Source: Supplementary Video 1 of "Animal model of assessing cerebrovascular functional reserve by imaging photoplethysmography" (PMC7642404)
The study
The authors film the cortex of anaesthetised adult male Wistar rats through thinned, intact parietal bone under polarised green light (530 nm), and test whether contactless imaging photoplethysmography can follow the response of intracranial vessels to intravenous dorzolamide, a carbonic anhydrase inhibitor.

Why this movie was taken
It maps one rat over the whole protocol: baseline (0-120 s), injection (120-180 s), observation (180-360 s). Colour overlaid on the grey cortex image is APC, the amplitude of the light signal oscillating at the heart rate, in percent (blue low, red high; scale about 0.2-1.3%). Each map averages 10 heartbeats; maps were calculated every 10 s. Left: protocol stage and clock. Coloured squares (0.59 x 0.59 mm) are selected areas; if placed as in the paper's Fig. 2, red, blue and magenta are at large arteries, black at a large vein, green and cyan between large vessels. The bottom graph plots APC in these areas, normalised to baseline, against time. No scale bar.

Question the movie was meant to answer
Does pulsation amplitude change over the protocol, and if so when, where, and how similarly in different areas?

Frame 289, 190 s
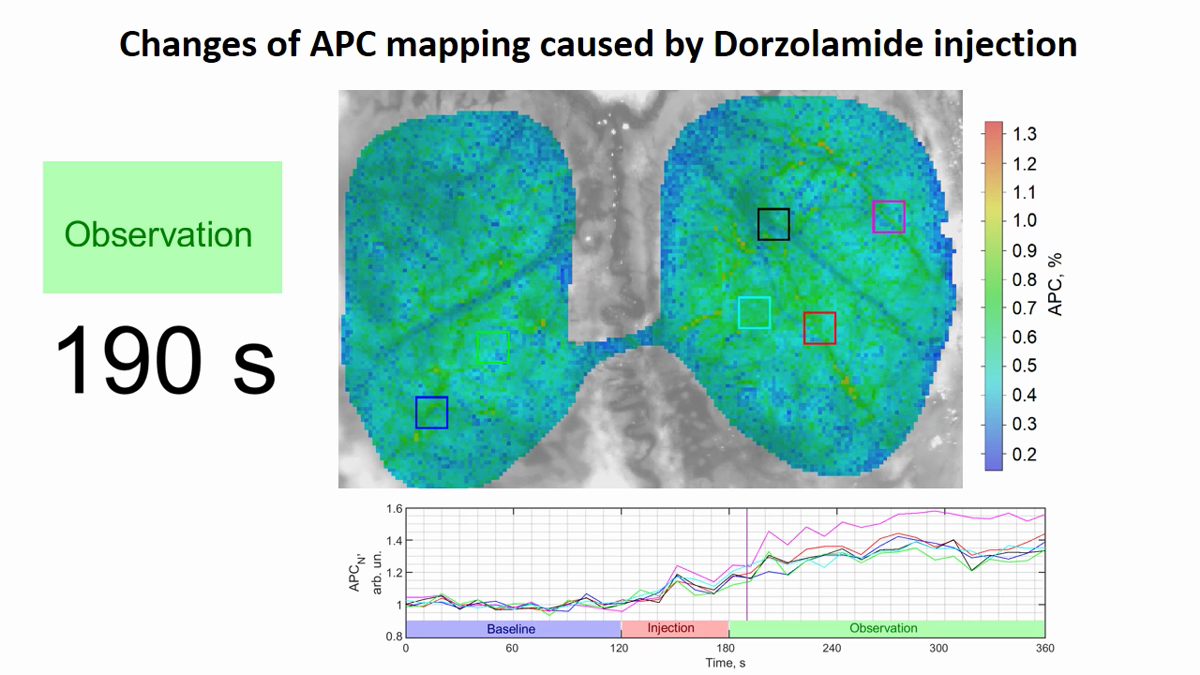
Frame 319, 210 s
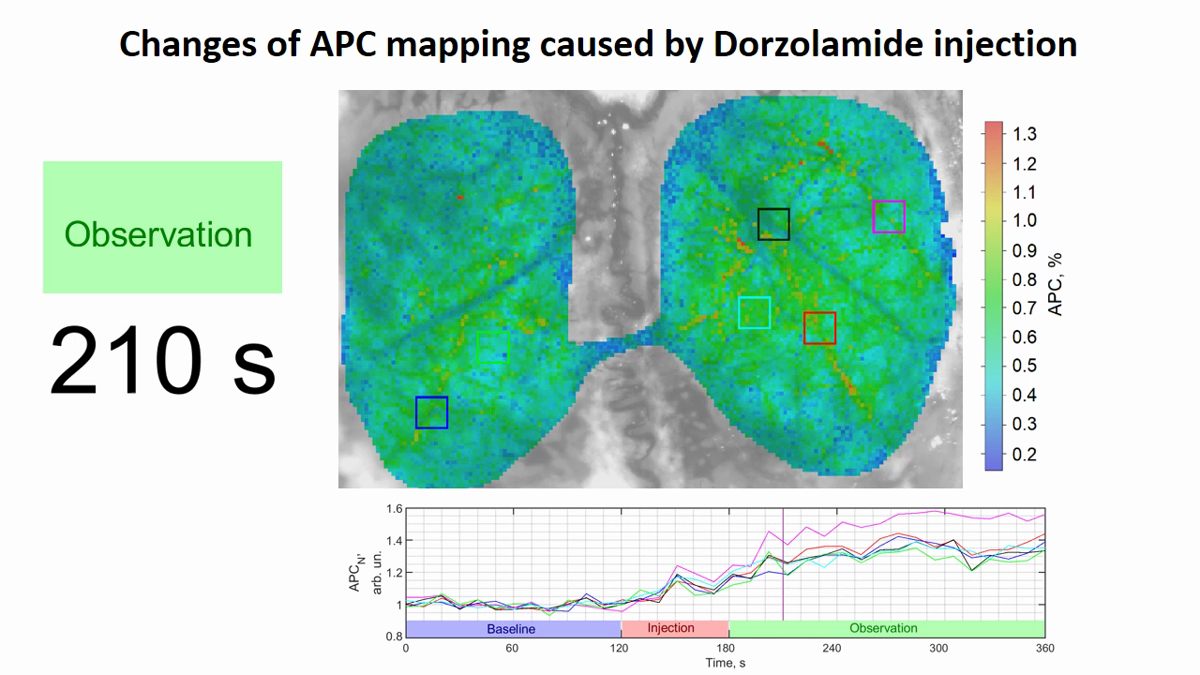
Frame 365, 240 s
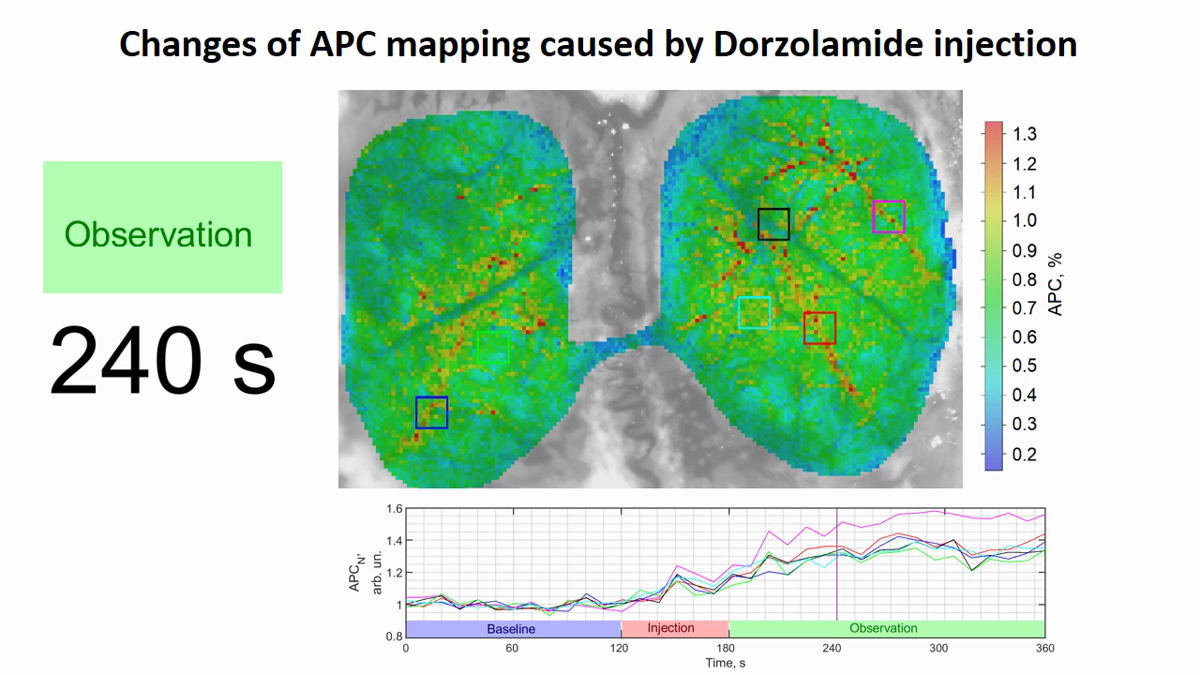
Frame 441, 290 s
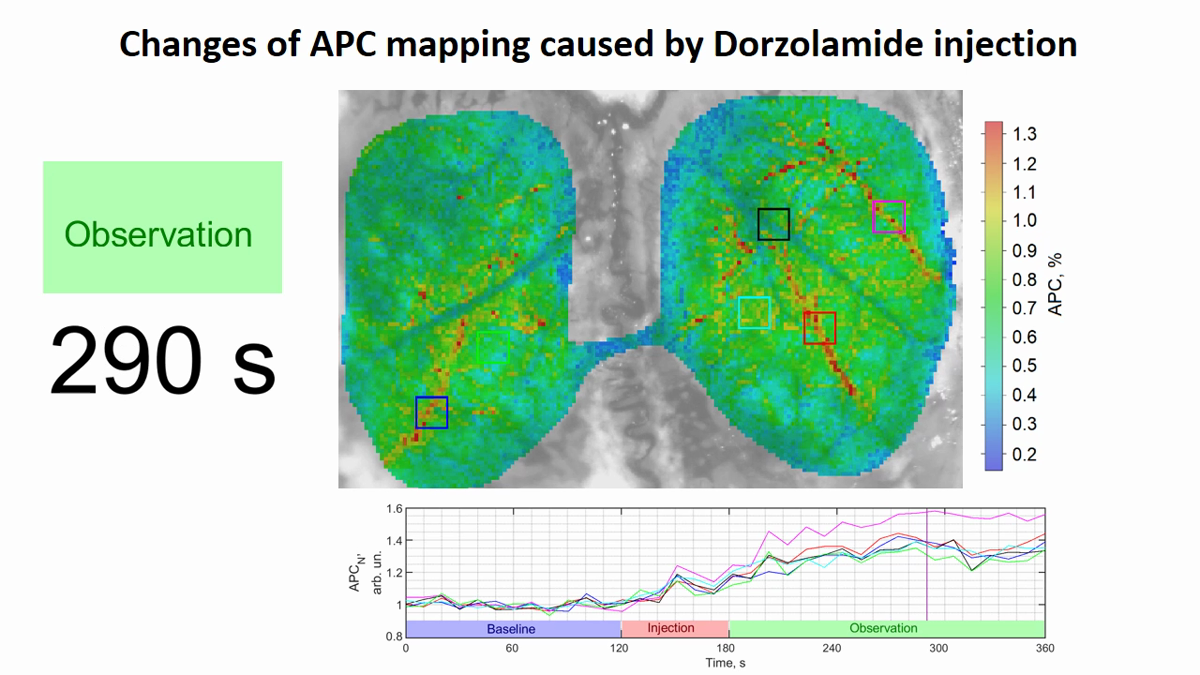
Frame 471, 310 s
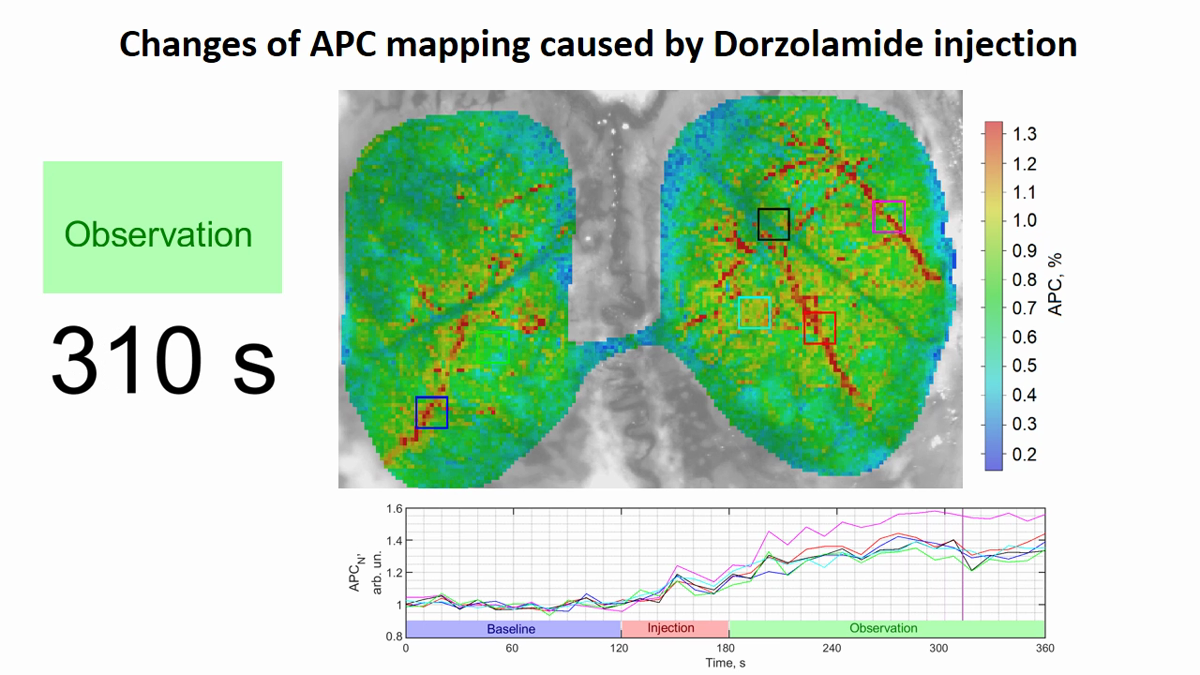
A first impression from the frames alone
Response may start in fine central-medial branches and reach the large lateral trunks 20-40 s later. Seen: at 200-220 s the new high-APC spots are mostly scattered speckles around the cyan and black areas and in a similar central-medial zone of the other hemisphere. At 200-210 s the streak beyond the red area, the clearest one at rest, is not obviously stronger, and the magenta trunk is weak. By 240-260 s the trunks fill in as near-continuous lines, and at 310-350 s they dominate. By the earlier notes, the cyan and red squares had gained 35-45% at 210 s against about 20% in magenta. Established: small arterioles are generally more CO2-reactive than large pial arteries, and upstream arteries can dilate later by conducted or flow-mediated signals. Inference: a small-branch-first, trunk-later sequence, possibly beginning near the border between arterial territories. Against it, the magenta trace rises early and high, and the threshold look of the colour scale could create an apparent order.

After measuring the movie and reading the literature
Drug response appears earlier near the brain's midline
In one rat given dorzolamide, pulsation of the brain surface began to grow about 10-20 s earlier near the midline than at the sides, and this order followed position far more than vessel size, although a few large side arteries also filled in late.

Dorzolamide acidifies tissue and relaxes brain arteries. The authors describe the rise in pulsation as similar in all areas and systemic. The first reader saw medial speckles at 200-220 s and bright lateral trunks later, and proposed that small branches respond first. Other rats, vessel diameters and raw video are not available, so cause and generality are untested.

I converted colours to amplitude with the movie's own scale. The order is there: cyan, black and green squares reach half of their final rise at 211-216 s; red, blue and magenta at 230-234 s. Medial cortex leads lateral cortex in 11 of 11 testable front-to-back bands, at quarter- and half-rise, and with an early or a late plateau; at fixed thresholds of +15% and +30% it leads in 10 of 11, the most posterior left band being reversed. Median quarter-rise is 194 against 205 s on the left and 186 against 205 s on the right. Baseline maps show no such gradient. Clipping touches at most 1% of pixels, and right-hemisphere places matched in amplitude still differ by 18 s.

Vessel size explains little of this. In 9 of 9 strips at equal distance from the midline, vessels and tissue reach half-rise within 3 s, though large trunks were present in only 3 strips. Among 14 artery segments the median lag behind surrounding tissue is under 1 s. But it is not zero everywhere: 3 of 14, all on the left lower trunk, lag by 13-15 s, and the lateral right trunk lags by 51 s at three-quarter rise. So the reader's late trunks are partly real, added to a stronger medial-to-lateral order. Lasting gain on the left and continued lateral growth on the right also affect the size of the lag.

Why medial cortex leads is inference: distal ends of middle cerebral branches, a territory border, or regional pulse-pressure transfer. Tissue may follow nearby artery walls. Retrograde dilation is known in sensory responses, at 1.15 mm/s, much faster than here.

The graph below the maps, which looks like Fig 3A, does not match them: it rises by 150 s, led by magenta, whereas the maps stay near baseline until about 180 s and magenta lags. Different recordings or processing are possible. The magenta trace is therefore weak evidence against the map order, and the clock of the maps deserves caution.

This is one rat. Maps from the other fourteen would decide.

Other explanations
1) Small vessels first, trunks later, by calibre. For: late filling of some trunks (3 of 14 segments at half-rise, 11-12 of 14 slightly later at three-quarter rise). Against: median lag at half-rise under 1 s, no trunk lag at equal distance. As the main cause of the order: about 10%; as a smaller added effect: about 40%.

2) Distal end of the arterial tree before its proximal end, with tissue following its local artery. Confounded with distance from midline; not tested. About 30%.

3) Colour threshold, clipping or noise floor. Against: own-range normalisation, matched-amplitude pixels, at most 1.0% clipping. About 5%.

4) Regional gain rather than timing. For: left medial/lateral ratio stays 1.06-1.14 late; the right lateral cortex keeps growing late, which lengthens its half-rise. Against: quarter-rise and an earlier plateau give the same order in 11 of 11 bands. Contributes to the size of the lag; as sole cause about 10%.

5) Optics, thinned bone, brain motion or regional pulse-pressure transfer changing with the injection. Not excluded: APC is not diameter; pulse pressure and heart rate change in the rat of Fig 3. About 25%.

6) Peculiar anatomy of this animal. Cannot be tested with n=1.

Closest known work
PMC7642404 (opened): same data; similar ROI responses, no timing.

PMC7481125 (passages opened), nearest for mechanism: dilation travels from arterioles to upstream pial arteries at 1.15 mm/s during sensory stimulation in awake mice. Same idea of distal-to-proximal order; differs in stimulus, species and speed (here about 20 s over roughly 3 mm, some 0.15 mm/s on the right), and here tissue between vessels shows the same delay.

Same group's rat iPPG, passages opened: PMC6863769, PMC13043429, PMC12463816, PMC10366118: maps or time courses; no medial-lateral timing in the passages seen. PMC12463816 gives a model in which artery-wall pulsation drives signal in nearby tissue.

Not opened, seen as abstracts: PMC7614432 and PMC9905170, haemodynamic delay maps in patients; regional delay is a known concept.

Left as new: a medial-before-lateral onset over rat cortex after a carbonic anhydrase inhibitor. Not found in searches 22-24, 31-33, 36, 37, which cover only open titles and abstracts.

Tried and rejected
Colour threshold and clipping; amplitude-matched pixels; earlier plateau; fixed thresholds without final level; baseline maps as null; artery versus surrounding tissue with late and baseline masks; equal-distance strips; map versus graph.

Results against my reading: the posterior left band reverses at fixed thresholds; left half-rise lag is only about 5 s; lasting gain contributes on the left; the right slope turns positive late; left lower trunk and lateral right trunk lag nearby tissue; front-to-back position also carries part of the right-hemisphere delay (standardised 3.2 against 7.5 for distance).

Corrections to my first version: strips agreeing within 3 s are 9 of 9, not 7 of 8; the gradient does not simply vanish on the right but reverses; the late trunk lag had been left out. In a check large left arteries fell in the 'fine' class through a size cut. A first graph extraction had a wrong axis and was replaced. The tile test failed on a coding slip in a check and was rerun in a check.

